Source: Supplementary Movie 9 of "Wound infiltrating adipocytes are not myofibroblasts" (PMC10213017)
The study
The authors culture full-thickness back-skin explants (2 mm punches, fascia side up) from newborn mice as an ex vivo model of wounding and scarring, and compare lineage-labelled adipocytes and fibroblasts by live imaging, sequencing and matrix assays.

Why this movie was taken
It is the later adipocyte recording (listed as 96 to 120 h of culture, day 4) in a set that also has a day 1 adipocyte movie and matching fibroblast movies. The explant is from AdipoqCre;R26LSL-H2B-mCherry mice, so nuclei of adiponectin-lineage cells are red. It is a single-panel view of a 3D multiphoton time-lapse. Cells were tracked automatically in Imaris by spot detection; the small pale spheres are probably the detected spots. Coloured lines are tracks, shown as trailing tails; colour gives time, blue early to red late. The printed clock runs from 0:00:00 to 13:27:14 (read as h:min:s), with frames about 15 to 17 min apart. Scale bar 100 µm.

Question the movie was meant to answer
Do adipocyte-lineage cells move in the explant at this stage, and if so, how far, in what directions, and how does each cell's movement relate to its neighbours'?

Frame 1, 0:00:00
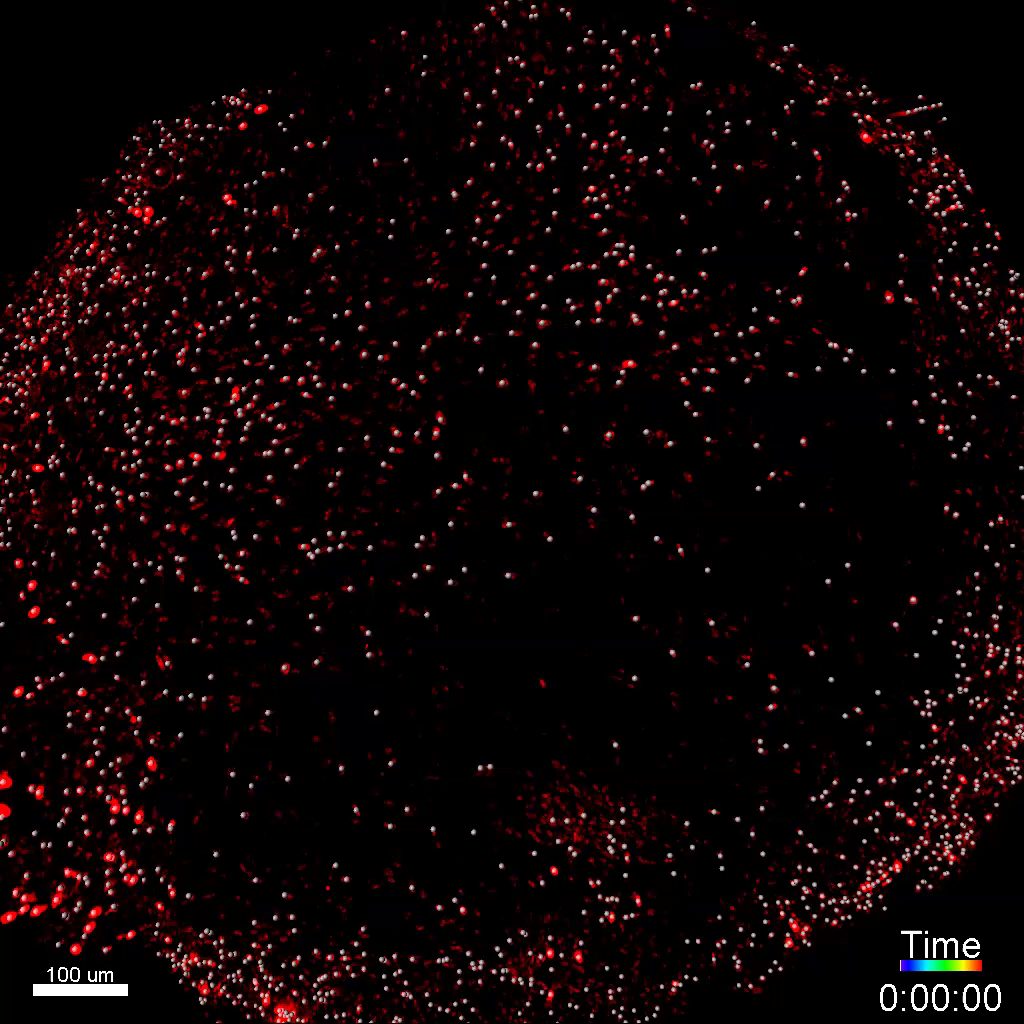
The explant is a newborn back-skin punch lying fascia side up, so the view looks into its deep connective tissue, where fascia fibroblasts, matrix, vessels and fat lie together. Adipocytes normally stay put, held in a basement-membrane-like coat around a large lipid droplet that presses the nucleus to the cell edge. Fascia fibroblasts, in other work, move collectively and drag matrix into wounds. This recording asks whether adiponectin-lineage cells also travel, and whether neighbours travel together. H2B-mCherry permanently marks nuclei of cells that have expressed Cre, so it reports ancestry and position, but not whether a cell still holds lipid.

At the start of this day 4 recording, the lineage is widespread but uneven: nuclei crowd the explant margin and one flank, and thin out across much of the centre. The margin may be crowded because cells gathered there over earlier days, because fat lobules lay there originally, or because the cut edge has curled; a deeper centre could also look emptier than it is. A few large, bright nuclei near the edge may be shallower or dying cells. Many dim nuclei carry no spot, so tracking samples only part of the population. No tails exist yet, so movement is still unknown.

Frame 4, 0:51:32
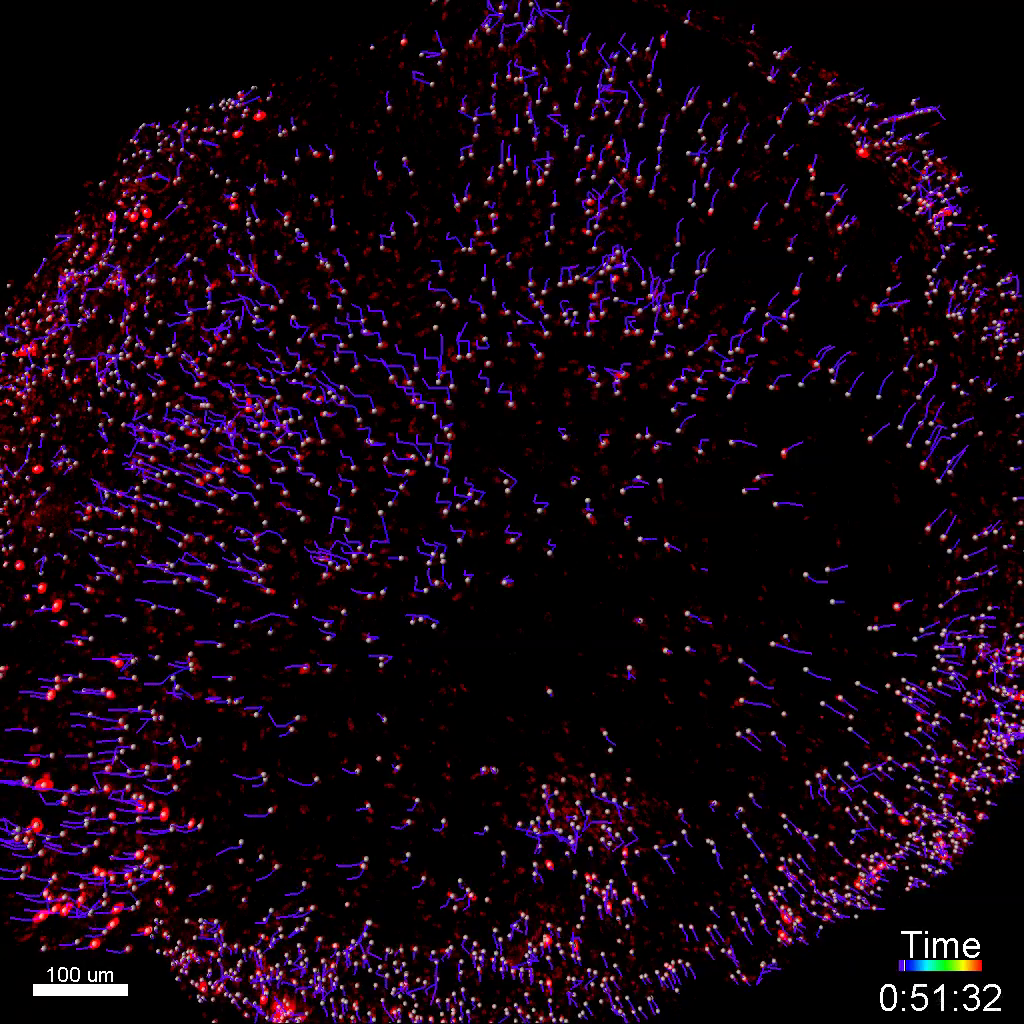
The adiponectin-lineage nuclei are moving, and on most sides they move together toward the middle of the explant. Cells on the crowded flank travel in near-parallel lines, typically by 20 to 30 µm and the outermost by about 40 µm, while opposing sides converge by about 10 to 15 µm. Inward paths from opposing sides rule out simple stage drift and fit a tissue being drawn together.

Parallel paths and a displacement that shrinks inward suggest shared transport, probably in connective tissue contracted by fascia fibroblasts, which in other explants move as a group to the centre and contract the skin (PMC7648088). The nuclei alone cannot separate passengers from pulling partners. Speed does not exclude crawling, because these are probably not round fat cells: in the study's membrane-labelled day 4 explant, adipocyte-lineage cells are elongated and branched. Both flanks move furthest in the first 17 minutes and then slow, and the day 1 adipocyte and day 4 fibroblast recordings also start fastest, so relaxation or uncurling after mounting probably adds to the pull.

Part of the upper flank and one margin behave differently: neighbours share stepped kinks, which may reflect image registration, and the upper margin beside the crowded flank moves little. Zigzags in dense clusters may be mislinked spots.

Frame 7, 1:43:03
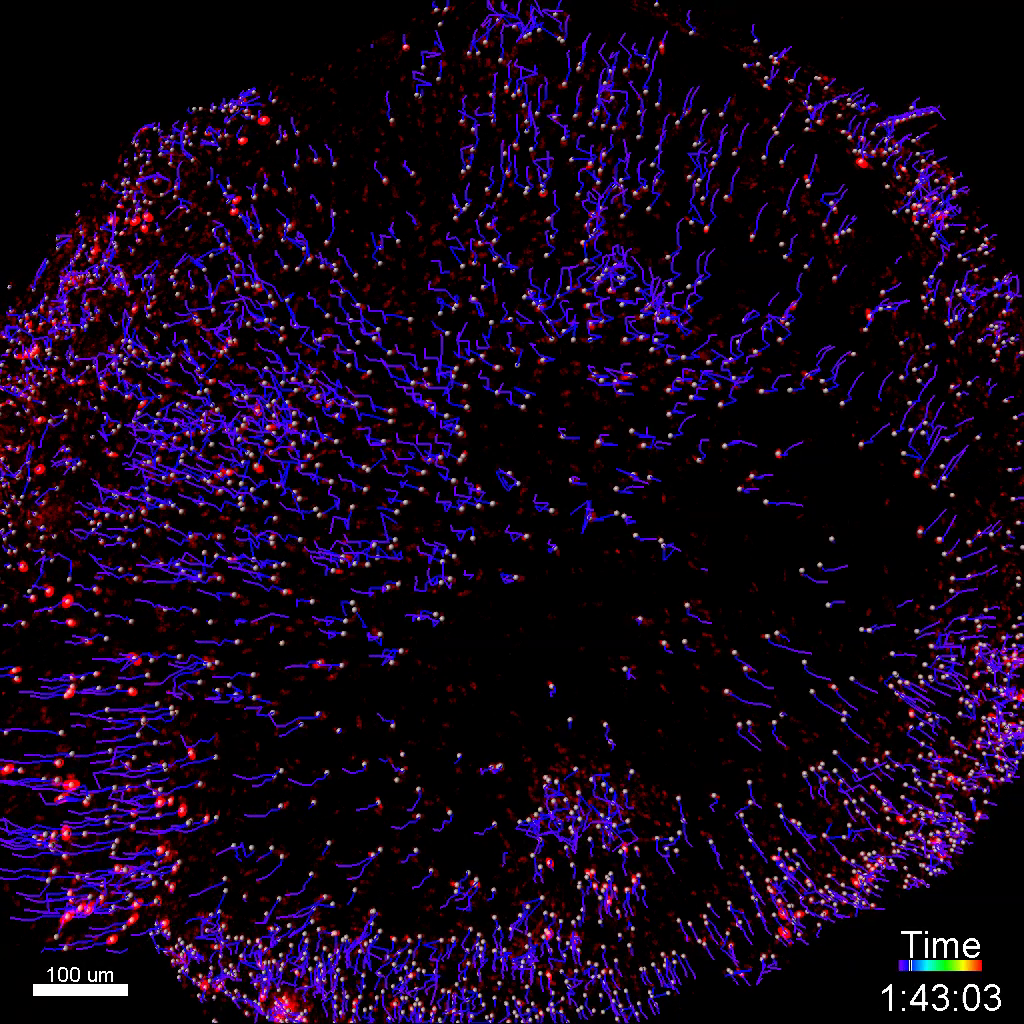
The sheet of adiponectin-lineage cells is still being drawn inward, most strongly on the crowded flank, but the pull weakens over this interval. Two of the outermost bright nuclei there advance about 30 µm, roughly half of it in the first 17 minutes, while bright nuclei at the inner edge of that group gain only about 20 µm or less. Trailing cells are therefore closing on leading ones, so the tissue is compacting as well as being carried. This renewed step means the flank's early movement did not simply decay once after mounting; uneven settling or uncurling remains possible.

The upper tissue also continues toward the centre by about 11 µm, and the lower margin and lower cluster move up by about 8 to 9 µm, while the opposite flank adds only about 4 µm. Convergence therefore still comes from all sides but is lopsided, slowest opposite the crowded flank. Neighbours largely keep their order along parallel paths, which favours shared matrix-borne transport, probably fibroblast-driven, over independent crawling. Central cells make short, variously directed paths with little net travel. They may lie where opposing pulls balance, or be poorly tracked.

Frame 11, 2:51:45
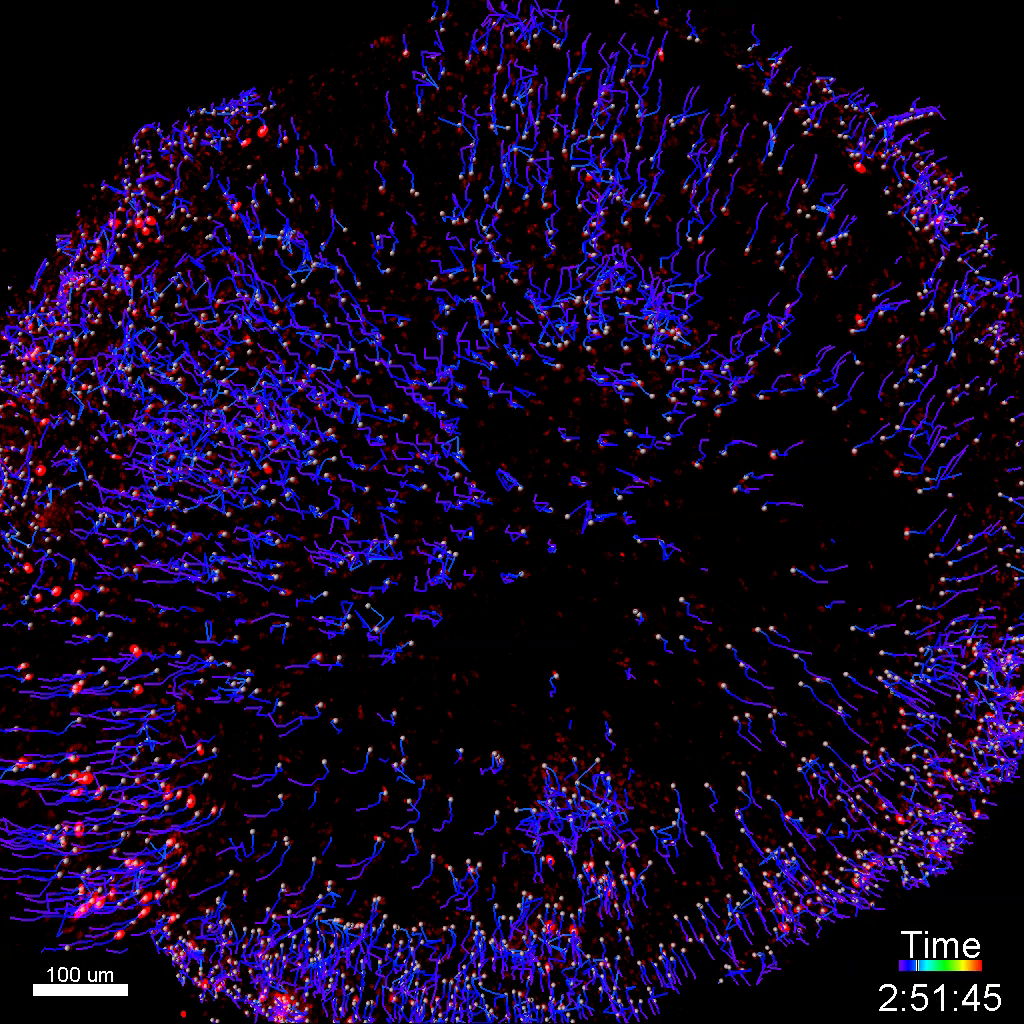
The contraction slows on every side, and most sharply on the crowded flank, so what remains is more even around the explant. The bright nuclei there, which advanced 20 to 30 µm in the last interval, gain only about 5 to 15 µm in this longer one, and their direction tilts upward. The upper tissue moves in by about 9 µm and the lower margin by about 7 µm, slightly slower than before, while the opposite flank gains only about 4 µm. The lopsidedness shrinks because the flank loses speed, not because other sides catch up.

The inward flow now carries only a fraction of its opening speed. Sustained tension in a continuous matrix, probably from fibroblasts, could approach balance in this way as the flank compacts and stiffens. Relaxation after mounting would also decay, and the study's day 1 adipocyte and day 4 fibroblast recordings slow over the same first hours, so this decline alone does not identify the engine.

Well-separated neighbours still move in parallel and keep their order. In the dense flank interior, new path segments zigzag in many directions; local rearrangement is possible, but mislinked spots are likelier, since isolated bright nuclei nearby advance only slightly.

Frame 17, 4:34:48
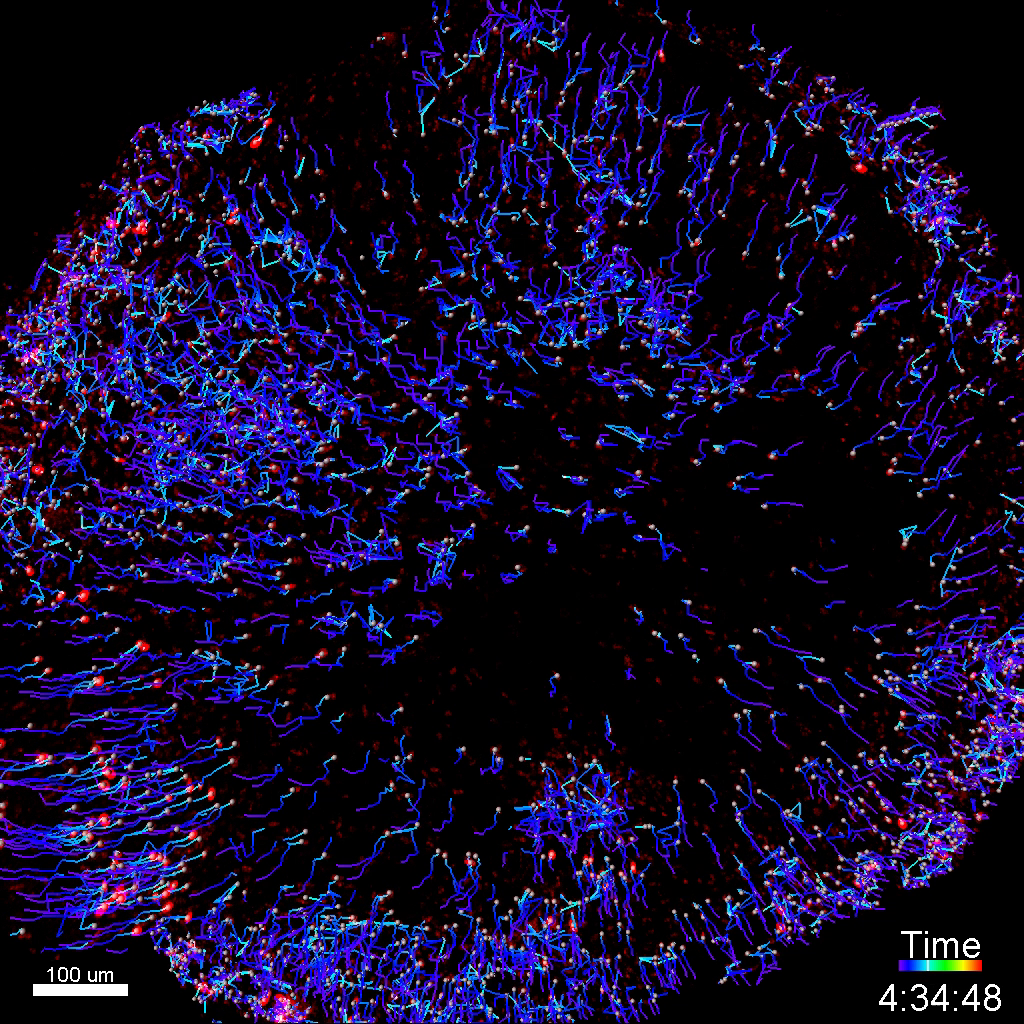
The inward pull becomes lopsided again, because the other sides nearly stop while the crowded flank keeps going. Bright adiponectin-lineage nuclei in the lower part of that flank travel together by about 20 to 27 µm, whereas most of those just above gain about 6 to 12 µm, and the opposite flank and upper margin barely shift. The lower flank is therefore not locked by compaction, and a movement confined to one region this late is harder to explain by settling of the whole explant.

The lower-flank cells advance unevenly, with the largest step, about 7 µm, between 3:26 and 3:43, in near-parallel paths tilted slightly upward. They outpace the tissue above, so this matrix is shearing as well as compacting. Fibroblast tension is probably stronger there, or attachment weaker; uncurling of that edge could look similar. Coherent groups surrounded by near-stationary cells again fit regional transport better than independent crawling.

In the upper crowded flank, path directions are increasingly mixed. Slow local jostling is possible, but abrupt straight jumps unmatched by neighbours, there and in the upper tissue, are probably mislinked spots, so they are weak evidence for individual migration.

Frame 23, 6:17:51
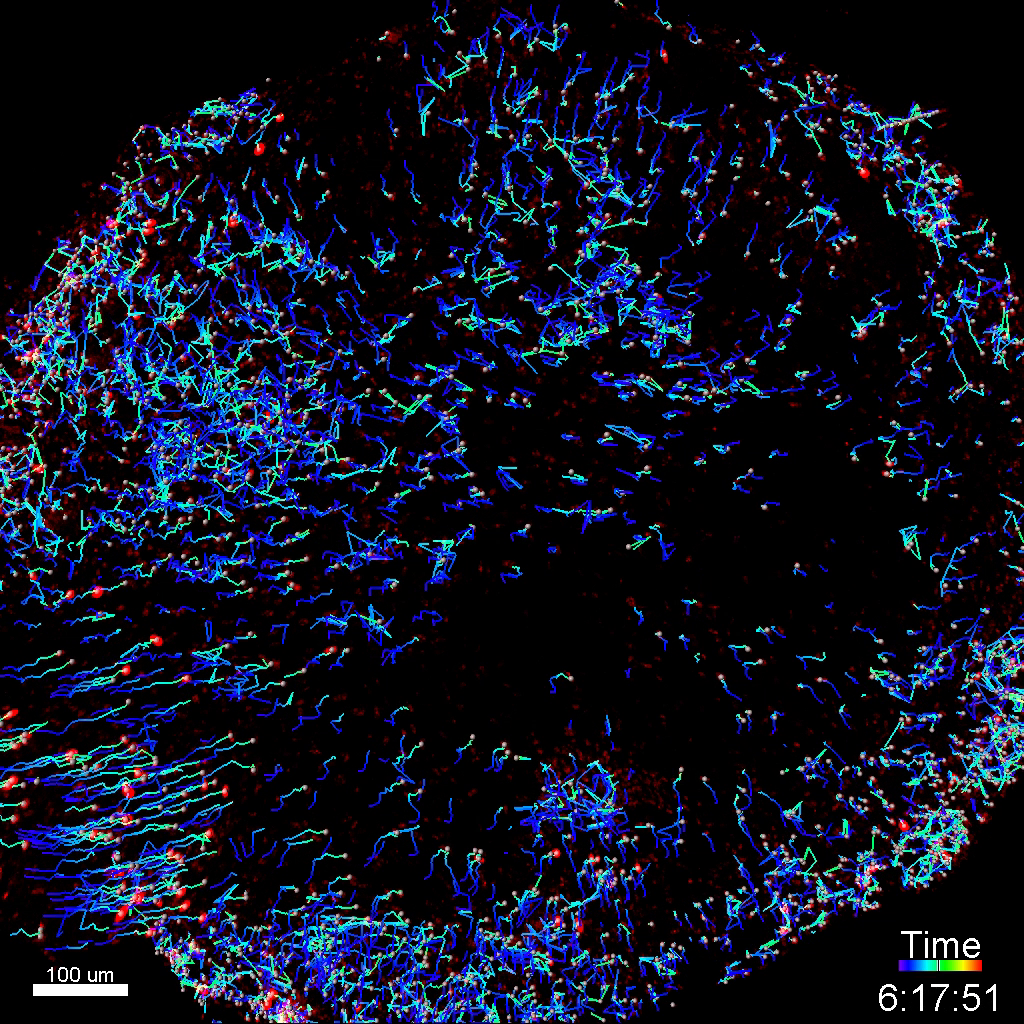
Contraction persists mainly on the lower crowded flank, while the rest of the explant nearly stalls. Bright adiponectin-lineage nuclei at the inner front of that group advance about 15 µm, and some farther out gain roughly 25 to 30 µm, so this tissue still compacts as it travels. The cells just above, which lagged before, now advance about as far (13 to 18 µm). The pull is therefore spreading upward and the shear I described has softened.

Neighbours keep their order along near-parallel paths, and more bright nuclei enter from beyond the imaged edge. That fits a continuous matrix strip being hauled inward, probably by fibroblasts, although adipocyte-lineage cells could contribute traction and slow uncurling remains possible.

Along the opposite flank and lower margin, nuclei shift only 3 to 4 µm, all the same way as the crowded flank, so part of the flank's advance is whole-explant drift. Tails shorten there because their oldest segments have expired.

One nucleus breaks from this pattern. It leaves a small group near the upper opposite flank after 5:26 and moves about 18 µm toward the centre by 6:18, while two nuclei a few tens of micrometres ahead of it stay almost still. This looks like individual migration. Directions in the upper crowded flank stay mixed, where mislinking still prevents such a reading.

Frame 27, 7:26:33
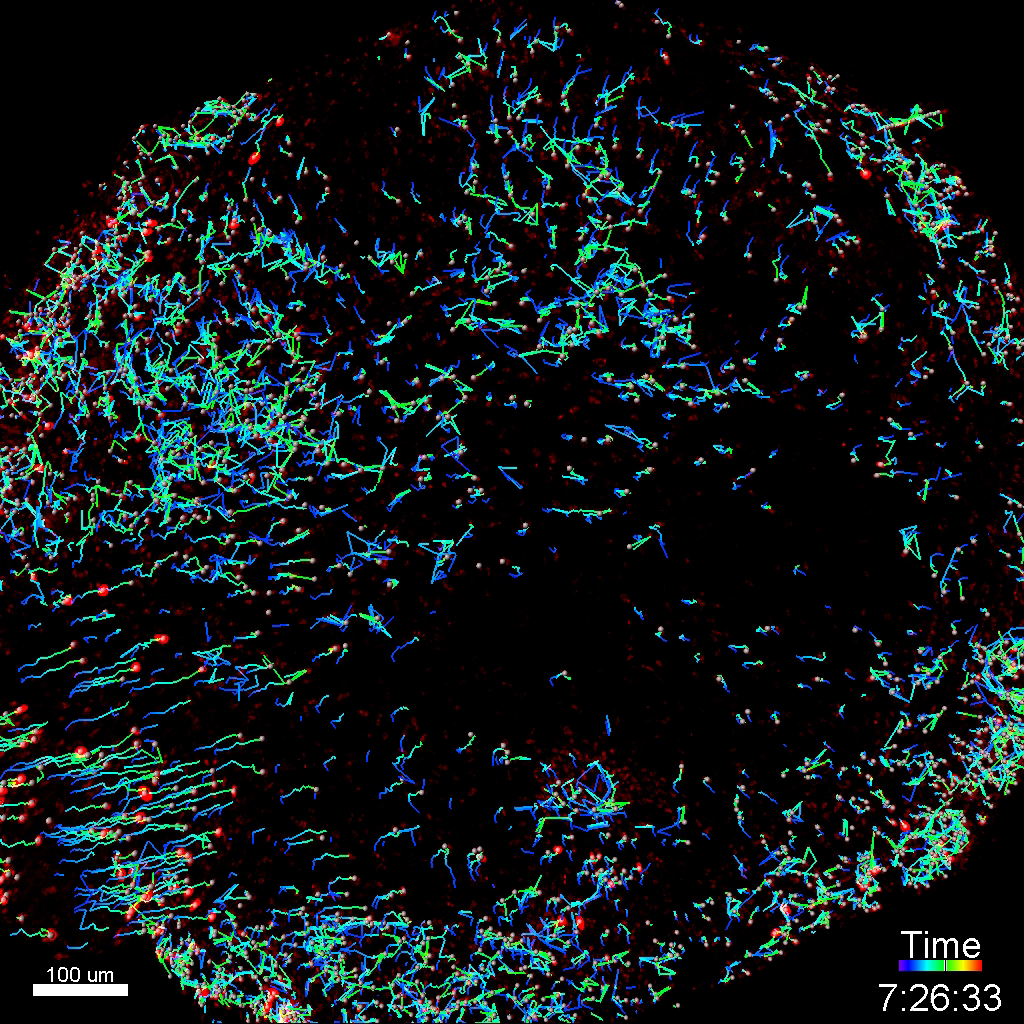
The lower crowded flank is still being pulled inward, at nearly the rate of the previous interval, while the rest of the explant stays close to stalled. Bright adiponectin-lineage nuclei across that group advance roughly 9 to 12 µm, and cells just above mostly 5 to 10 µm, so the spread of the pull upward was only partial.

Several flank neighbours advance mainly in the first and third 17-minute intervals and nearly pause between. Because isolated nuclei on the opposite flank do not share these steps, whole-field shift is an unlikely cause. Fibroblast tension building and releasing at local attachments could cause them, as could jerky uncurling.

Behind the group, a nuclei-poor pocket about 100 µm wide now separates it from nuclei entering from beyond the imaged edge. Both sides of the pocket move inward by about 10 µm, so it is mainly being carried into view with the tissue, not torn open here.

The lone nucleus near the upper opposite flank travels another 24 µm toward the centre while nuclei ahead of it shift about 3 µm. Such steady progress past still neighbours is strong evidence for individual migration. One bright nucleus at the upper margin also moves about 10 µm inward while its close neighbour stays still; this may be migration, or two layers sliding at different depths.

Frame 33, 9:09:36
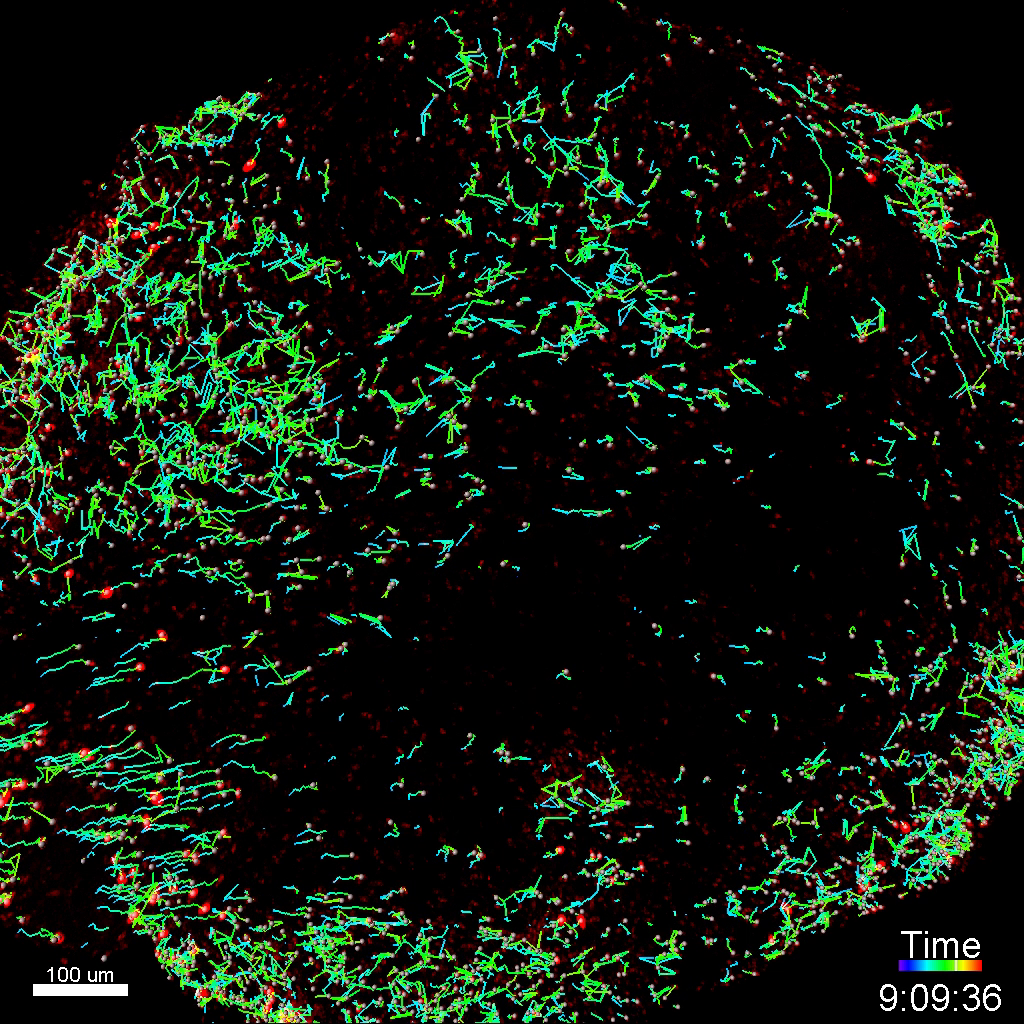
The collective inward haul is running down, and a few adiponectin-lineage cells now clearly move differently from their neighbours. Marked nuclei on the lower crowded flank typically gain only about 3 µm in 103 minutes, about a fifth of the earlier pace, and a few at the front up to about 11 µm. Those just above gain about 5 µm or less. Their old parallel paths mostly record earlier travel. The matrix has probably reached a balance between tension and resistance, or fibroblast pulling has eased.

The clearest exception is the lone nucleus near the upper opposite flank. It advances about 50 µm toward the centre, roughly 0.5 µm/min, along a smooth curved path, past nuclei that shift only about 3 µm. A passive ride on matrix is unlikely when the surroundings stay put, so this cell is almost certainly migrating. A second nucleus starts nearby by 8:52 and follows a converging course.

One bright nucleus just above the lower-flank strip climbs about 25 to 30 µm toward the dense upper flank, mostly between 8:00 and 8:52, while a neighbour about 35 µm away barely shifts. Individual migration is plausible, though local recoil or a sliding layer could do this. The upper-margin nucleus noted earlier also moves another 8 µm or so past its still neighbour. Shared transport dominated earlier, but it does not explain every cell.

